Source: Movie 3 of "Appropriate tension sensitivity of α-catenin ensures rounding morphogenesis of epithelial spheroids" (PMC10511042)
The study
The authors culture human colorectal cancer epithelial cells (DLD-1 and derivatives) in suspension, in non-adherent wells, and film how the cell masses behave over time. In other experiments they test what the tension sensitivity of α-catenin, a protein of cell-cell adherens junctions, does in this process.

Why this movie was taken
It is part of setting up the culture model, in which the well sets the starting shape of the cell mass. Dispersed DLD-1 cells, with no mutation or drug, were seeded into V-bottomed microwells of non-adhesive PDMS. Phase-contrast time-lapse, no fluorescent marker. Four rows of eight wells are shown; from top to bottom the wells have length-to-width ratios of 1:1, 1.5:1, 2:1 and 3:1. The printed clock (hours:minutes) runs from 00:00 to 48:00 over 289 frames, so about 10 min per frame. Scale bar 250 µm.

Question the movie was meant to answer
Does the outline of the cell mass change over 48 h, when, and does this depend on the aspect ratio it starts with?

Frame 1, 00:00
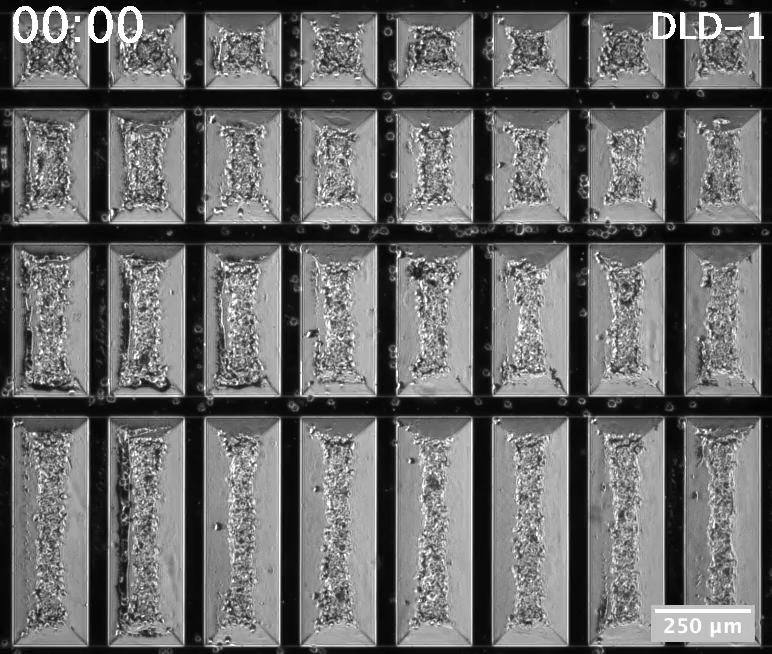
DLD-1 cells are colorectal cancer epithelial cells that still make E-cadherin and α-catenin, so when they meet they can build adherens junctions. There, the cadherin-catenin complex ties neighbours to one another's actomyosin, and α-catenin, which changes conformation under tension, strengthens that link under load. The non-adhesive PDMS offers almost no foothold, so the cells' main lasting partners should be each other. In other cell aggregates, adhesion and cortical contraction act like a surface tension and drive compaction and rounding. The experiment asks whether these masses do this, when, and whether an elongated start delays or prevents it.

At this point the wells, more than the cells, set the shape. Gravity has collected the cells along the V-shaped floors, giving near-square masses in the 1:1 wells and strips several times longer than wide in the 3:1 wells. Individual rounded, refractile cells remain distinguishable, the margins are ragged, and cells trail up the corner creases, all of which suggest a loosely packed, little-compacted pile. Many masses are already slightly waisted, which may reflect well geometry or early cohesion; one frame cannot separate them. Phase contrast does not show junctions, so contact maturity must be inferred from later behaviour. Single cells stranded on the ridges between wells lie outside the masses.

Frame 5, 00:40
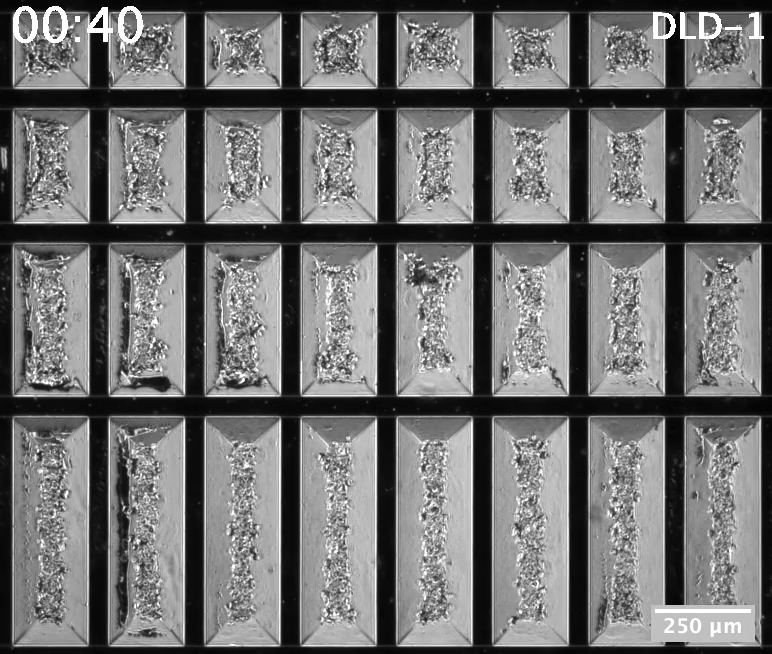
The cells are beginning to gather into each other, and the masses draw in slightly from the well ends and corners. Many of the trails of cells up the corner creases shorten or disappear, and several 3:1 strips end a little farther from the end walls. The margins become lumpier as edge cells bunch into small clusters. First cadherin contacts, pulled on by cortical actomyosin, probably contribute, but cells sliding down the non-adhesive slopes would look similar. Individual refractile cells are still visible, so compaction is not established.

Aspect ratio is essentially unchanged in all four rows. Waists now differ between neighbouring wells of the same shape, as in two 2:1 masses that have narrowed locally, so geometry alone does not explain them; uneven packing or local cohesion probably matters.

The stranded ridge cells vanish within the first 10 minutes, too abruptly for crawling. They were probably washed or knocked off, consistent with their poor hold on PDMS.

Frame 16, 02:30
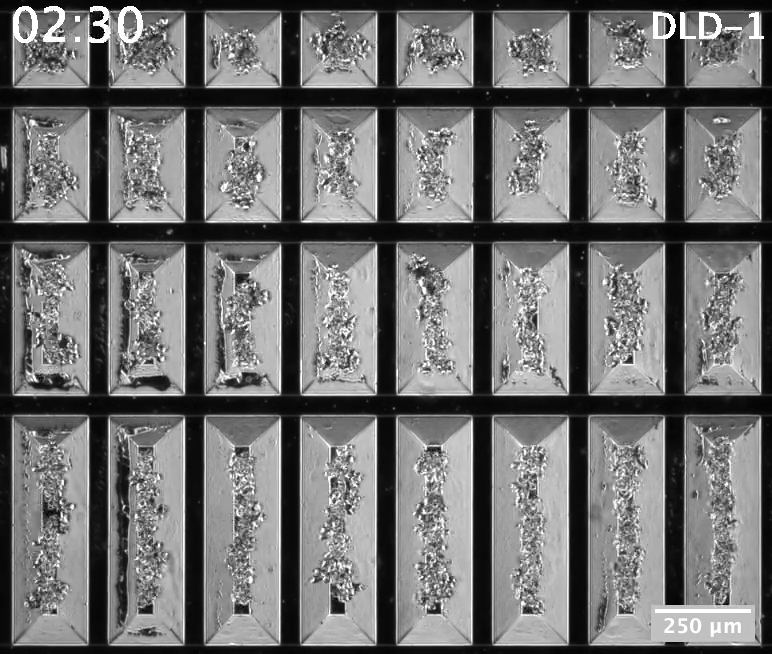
The DLD-1 cells now behave as cohesive clumps and begin pulling together along the mass. Many 3:1 strips draw back from one or both ends, baring small patches of well floor, first in a few wells near 01:40 and in many by 02:30. Gaps also open along strips where cells bunch into neighbouring lobes, some displaced sideways onto the slopes. Sliding downhill cannot explain cells leaving the lowest ground, so strengthening cadherin contacts, pulled by actomyosin, are the likelier cause, though fluid motion could shift loose lobes. The bared floor is a narrow flat rectangle, so my earlier picture of a simple V-shaped floor needs correcting.

Contraction is still mostly local, as if clumps form faster than tension can be shared along the whole mass. The long strips shorten only slightly, and the 1:1 and 1.5:1 masses become more irregular rather than rounder. Individual cells remain refractile and margins rough, so compaction has not yet produced a smooth surface.

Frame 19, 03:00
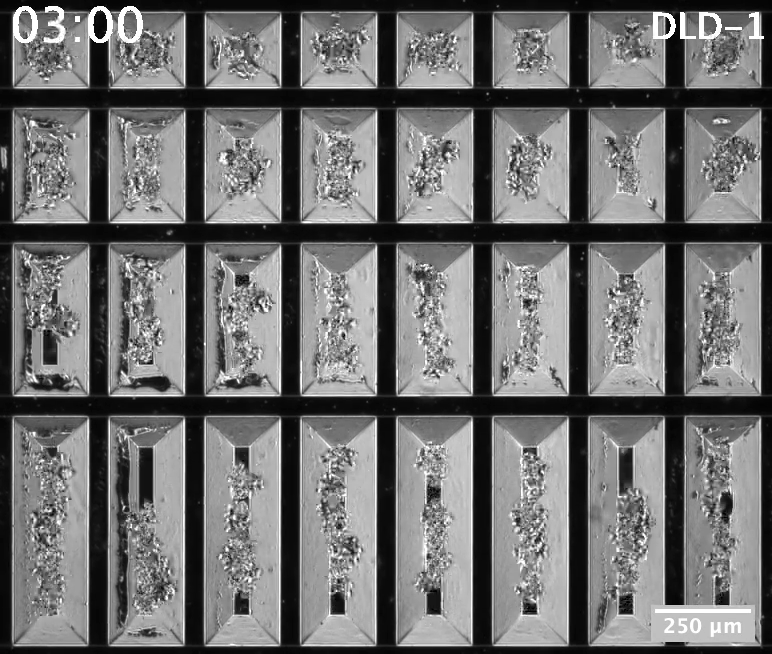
Some of the DLD-1 strips now move as connected bodies, so cell-cell adhesion already holds many cells together over long distances. In two 3:1 wells, one end of the mass pulls back by roughly 105-130 µm, nearly all within a single 10-minute step in one and over two steps in the other, while the rest thickens and bulges onto the slopes. One 2:1 mass likewise vacates about half its floor. This is too fast for epithelial crawling. Actomyosin tension pulling a weakly held end inward could explain it, as could local fluid motion sliding the clump along slippery PDMS. Shaking of the whole plate is less likely, because neighbouring wells jump at different moments and in different directions.

Elsewhere cohesion stays patchy, with lobes joined by thin necks or separated by bare floor in other 3:1 wells. Several gaps visible at 02:30 have closed again, so I leaned too heavily on contraction: some were reversible shifts of loose clumps.

The 1:1 and 1.5:1 masses shuffle without clear rounding. Margins remain rough and cells refractile, so shortening precedes surface compaction.

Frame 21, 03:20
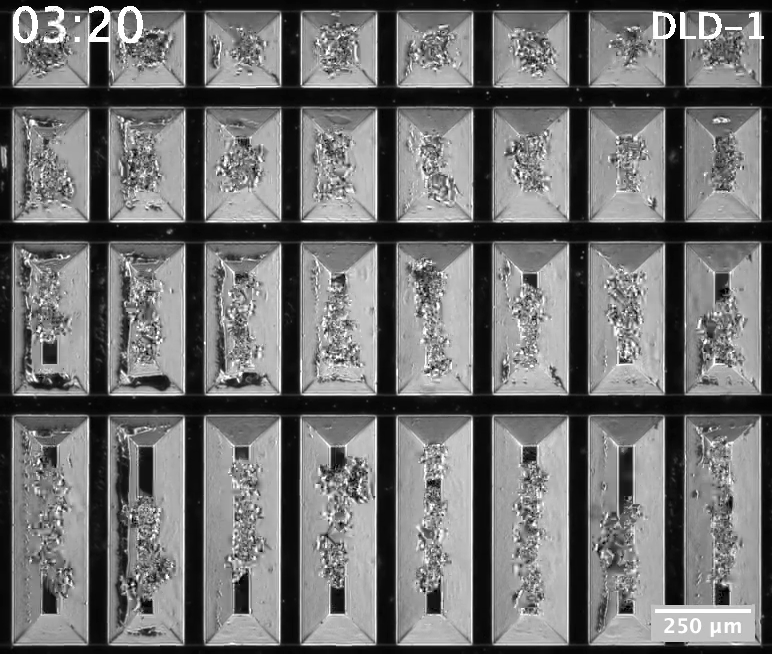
The DLD-1 masses are still rearranging as loosely linked clumps, held together well enough to move in pieces but not yet drawn into one stable body. One 3:1 strip bares floor at one end while covering the floor it had left at the other, so much of this is sliding rather than contraction. In another, the bulge switches from one slope to the opposite one within 10 minutes, again suggesting fluid motion or shaking of clumps that barely grip PDMS.

Joins between clumps probably remain weak and easily remade. One lobed 3:1 strip becomes nearly continuous, while another separates into a large clump on the slope and a smaller one, joined by a thin, sparse stretch.

I overstated shortening at 03:00: the 2:1 mass that vacated half its floor has re-covered part of it. However, two withdrawn 3:1 ends stay bare, and another 2:1 mass newly withdraws. The shorter masses change outline without lasting rounding, so no aspect-ratio effect is established.

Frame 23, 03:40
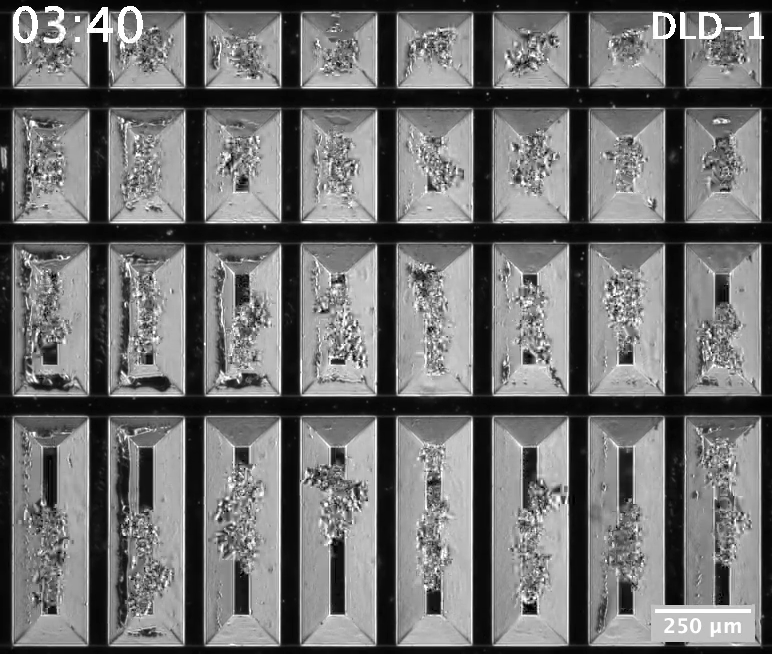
The DLD-1 masses are now shortening along the long axis as their loose lobes gather into single bodies, most clearly in the 3:1 wells, whose median length falls from roughly 370 to 310 µm in 20 minutes. The two clumps joined by a sparse stretch at 03:20 merge within 10 minutes, and by 03:40 that mass has gone from roughly 350 to 210 µm, leaving bare floor at both ends. Another loose 3:1 strip loses about a quarter of its length, and a third recentres while withdrawing from one end.

Sliding alone would expose one end and cover the other, so 03:20's emphasis on sliding no longer accounts for these masses. Actomyosin tension passed through cadherin contacts could reel lobes together, but such fast steps also fit clumps being nudged together, folding and sticking on contact. One 3:1 end folds onto the slope, supporting the second route.

Progress is uneven: one 3:1 strip barely changes, some 2:1 masses retract, and a 1.5:1 mass vacates part of its floor. The 1:1 masses only change outline. Rough margins and refractile cells show that gathering still precedes surface compaction.

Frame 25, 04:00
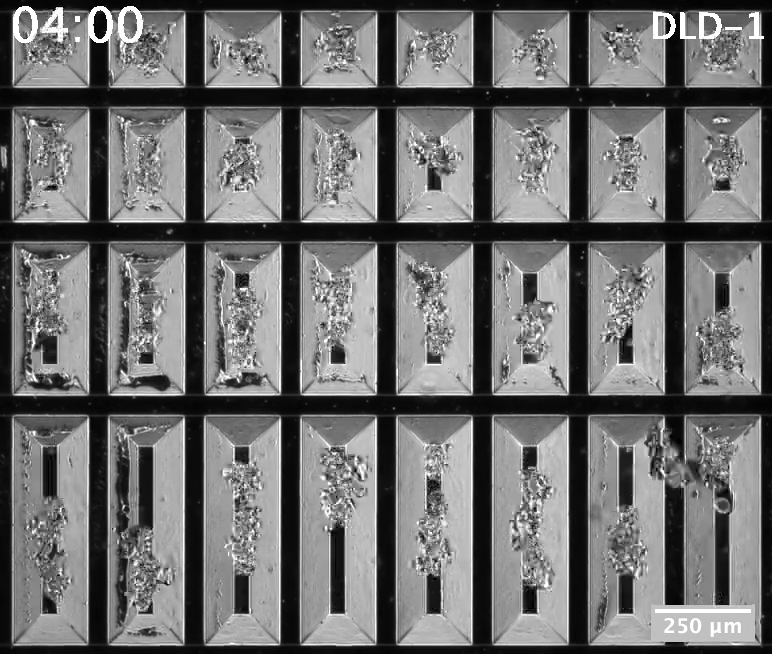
The DLD-1 cells now hold together well enough to be carried as large pieces, but the masses remain flexible and weakly anchored. Between 03:50 and 04:00, the last 3:1 strip vacates most of its floor while an out-of-focus, ragged train of cells appears draped over the ridge into the neighbouring well. Cells cannot plausibly climb non-adhesive PDMS that fast, so something probably lifted part of the strip, with cell-cell adhesion keeping it together, although a clump drifting in from elsewhere is possible. The other wells do not lurch together with it, so handling of the whole plate is unlikely; a local disturbance is a better guess, perhaps a small bubble, since a ring-shaped object now sits on the vacated floor. This well's shortening should not count as contraction.

Elsewhere, some 3:1 masses shorten modestly, one 2:1 strip gathers into a broader clump, and a 1.5:1 mass bares half its floor. Cell-free openings appear within several 1:1 and 1.5:1 masses, suggesting loose networks or folded sheets rather than solid tissue. Stable compaction and an aspect-ratio effect remain unproven.

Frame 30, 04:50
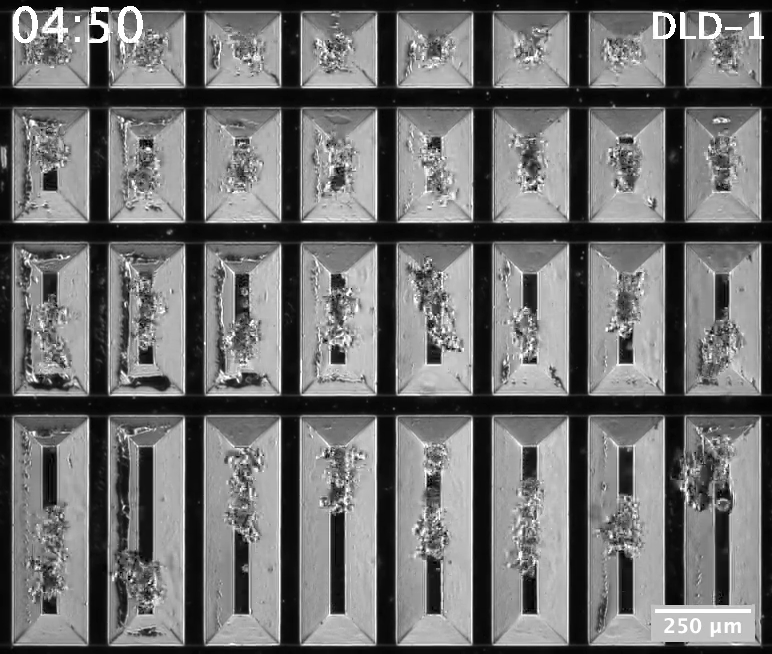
The DLD-1 masses are covering less ground as well as becoming shorter, so cell-cell adhesion is starting to pull loose networks into thicker bodies. In all four rows, including the 1:1 wells, the projected area is now roughly half of what it was at 00:00, and cell-free openings fill in several 1:1 and 1.5:1 masses. Gathering is therefore not just an elongated strip shortening. The darker centres match the outline of the floor, so they probably show the floor through the mass and say little about packing. The 3:1 masses shorten by very roughly a fifth over 50 minutes, and one bent strip straightens as it does so. Cadherin contacts loaded by actomyosin fit this slower gathering better than the earlier single-step jumps.

The train of cells over the ridge returns to its own well by 04:20, then the mass leans over the ridge again by 04:40. This makes a drifting clump unlikely and favours a mobile, attached part of the mass.

Progress stays uneven: one 3:1 mass keeps two separated lobes, and one 1.5:1 mass spreads back along its floor. Margins remain rough, so the surfaces have not yet smoothed.

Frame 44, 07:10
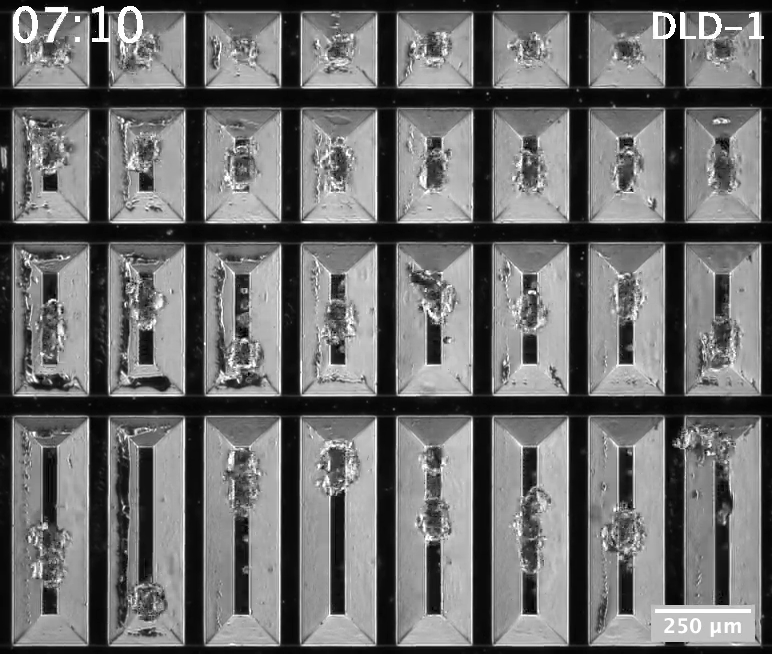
The DLD-1 masses are finishing their fast gathering phase: loose piles have become coherent bodies with their own surfaces. From about 05:40, projecting clusters are drawn in, and many 1.5:1 and 2:1 masses become smoother ovals. Several 3:1 masses shorten progressively, one from roughly 250 to 180 µm, and two become nearly round. Typical length in the 3:1 wells is now about 150-165 µm, less than a third of the starting 500 µm, and all three elongated rows sit near a length-to-width ratio of 1.6. Projected area has fallen to about 40% of the start in every row. Strengthening cadherin contacts and cortical actomyosin probably now act across whole masses, producing an effective surface tension.

Starting length therefore does not set the pace; longer strips have shortened proportionally faster. One 3:1 mass stays elongated with a hooked end, and another keeps two lobes that round separately, suggesting tension shortens what is well connected but cannot close a weak gap. The mass leaning over the ridge gathers against the end wall, still straddling it. Some masses also shift bodily, so they remain poorly anchored.

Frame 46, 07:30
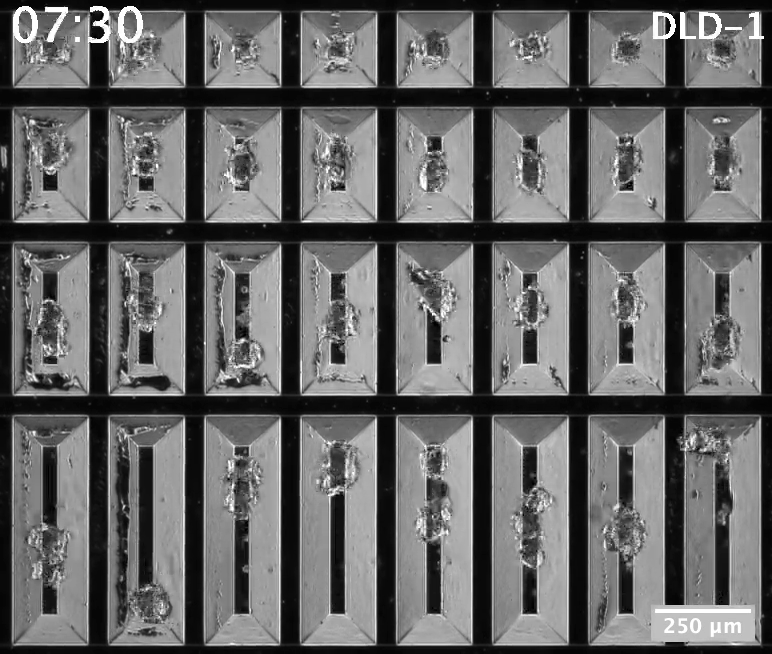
The DLD-1 masses continue to compact slowly, but their surfaces can still be deformed. Two 2:1 masses become slightly tidier ovals, and one 1:1 mass gathers into a denser, more even clump. The 3:1 mass near its end wall stays round. Continued junction building and cortical contraction would fit these small changes, though 20 minutes is too short to separate them from bodily shifting and tilting.

One 3:1 mass that looked nearly round at 07:10 becomes angular again, with a lobe protruding at its lower end, so my note leaned too heavily on a whole-mass surface tension. Its cells probably hold together but still rearrange, or the loose body has rolled to show another face.

The two-lobed 3:1 mass has not fused: a thin, dim stretch still links the lobes, with no clear shortening. The hooked mass also stays elongated, and the ridge-straddling one remains draped. Connectivity still seems to limit shortening, and starting ratio alone does not explain it.

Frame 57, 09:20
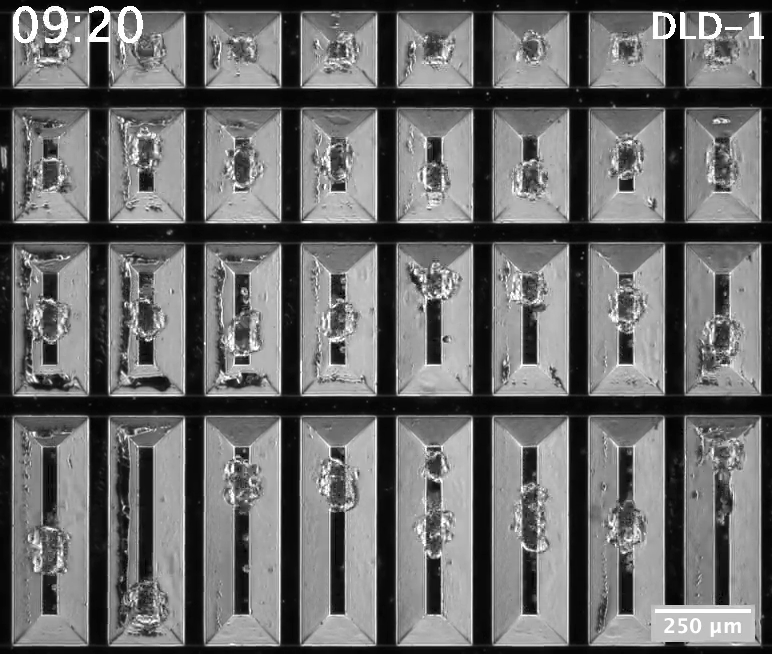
The DLD-1 masses continue drawing in their projections, so masses from differently shaped wells are becoming more alike; the three elongated rows now all average a length-to-width ratio near 1.4-1.5. The hooked 3:1 mass loses its hook, straightening into one oval by about 08:10 and then shortening from roughly 210 to 185 µm. Two 2:1 masses also become short ovals, and the slanted one gathers at the end of its floor. Gradual cell rearrangement under cadherin-transmitted actomyosin tension would explain this, though some masses also slide along the floor or roll.

The ridge-straddling mass withdraws over about an hour and gathers into a rounded body in its own well. This slow retraction fits tension reeling in an overhang, probably helped by gravity. The dark streak below it stays fixed to the well while the mass moves, so it is probably a flaw in the wall with a few trapped cells, not part of the mass.

The two-lobed mass does not fuse: both lobes tighten while their link stays thin and sparse, so each may be compacting separately. Another 2:1 mass spreads out longer than before, showing that compaction is still reversible. Persistently rough, lumpy margins place most masses short of a smooth, tensed surface.

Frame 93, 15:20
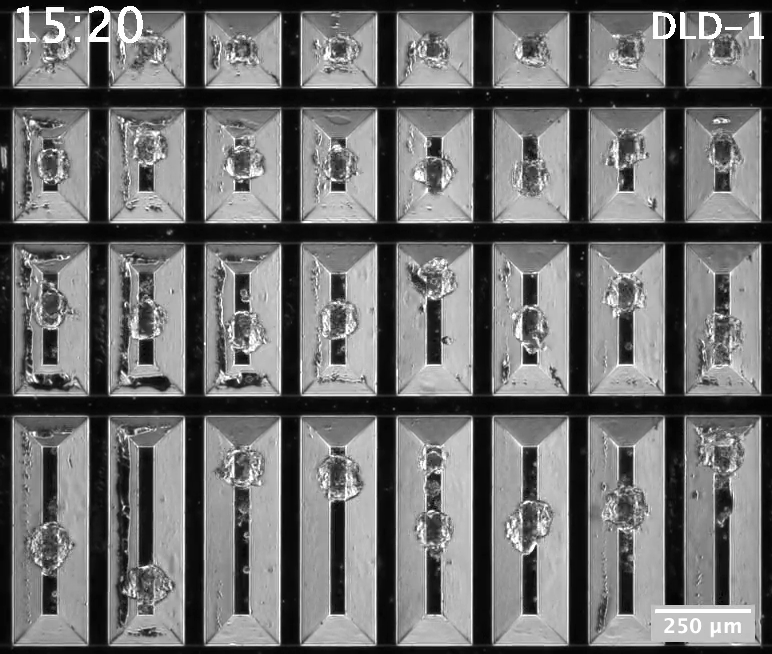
The DLD-1 masses are rounding up as whole bodies, with cells probably rearranging under tension shared through cadherin contacts. The long 3:1 mass shortens from roughly 185 to 145 µm over several hours while growing wider, the redistribution expected from an effective surface tension. Its neighbour likewise becomes nearly round, and several 1:1 and 2:1 masses draw into more even outlines. All four rows now average a length-to-width ratio of about 1.2-1.3, yet projected area has hardly fallen since about 07:30, so this slow phase mainly reshapes masses that are already compact. Broad, smoother faces on a few masses suggest cells sealing into a continuous surface, though tilting may contribute. Many margins remain lumpy.

Masses from different wells thus converge in shape but not in size: typical diameter rises from about 85 µm in the 1:1 wells to 120 µm in the 3:1 wells, as more cells would predict. One slanted 2:1 mass stays elongated. In the two-lobed well, the lower lobe rounds while the dim link gathers into a small bead; my earlier “link” may have been a separate cluster carrying little tension. Several compact masses still slide along the floor, so rounding does not require anchorage.

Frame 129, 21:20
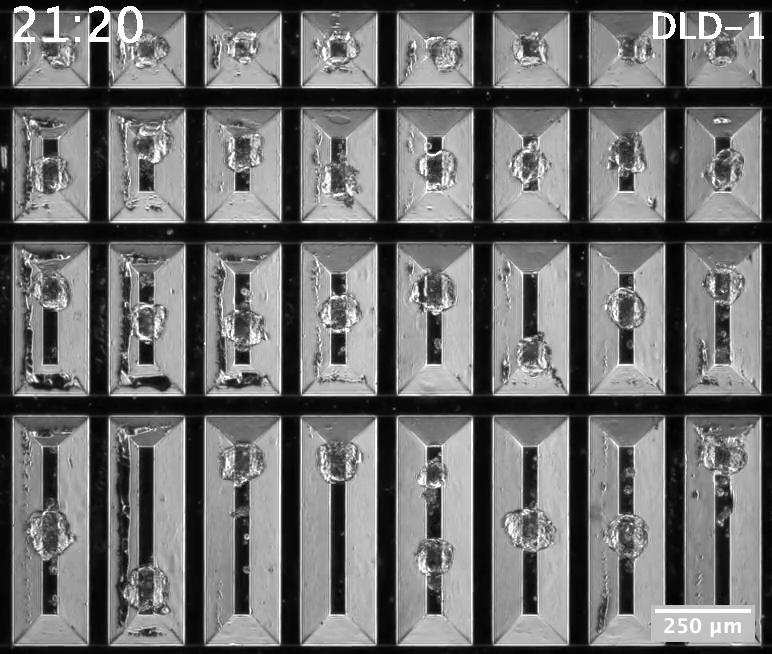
The DLD-1 masses have largely settled into short, rounded bodies, and starting aspect ratio is no longer obvious in most outlines, although the 3:1 masses remain the widest and the 1:1 masses the smallest. The last clearly elongated 2:1 mass becomes compact by 17:20 after shifting to the opposite end of its floor. Another 2:1 mass absorbs its ragged side flap by about 19:20, and a large 3:1 mass shortens from roughly 140 to 120 µm. Cortical tension and cadherin-mediated cell rearrangement probably continue to draw in projections, though rolling also alters outlines.

In the two-lobed 3:1 well, the bead meets the upper lobe by 18:20 without joining it smoothly, while the lower lobe drifts farther away. A second small clump lies on the floor just beyond the lower lobe from about 17:20 and also stays outside it. This supports separate aggregates rather than one mass under shared tension: fusion needs contact, which a long floor can prevent, and contact alone may not be enough.

Rounding is not uniform or secure. One 1.5:1 mass turns ragged after 18:20, perhaps by loosening or tipping. Lumpy margins persist elsewhere.

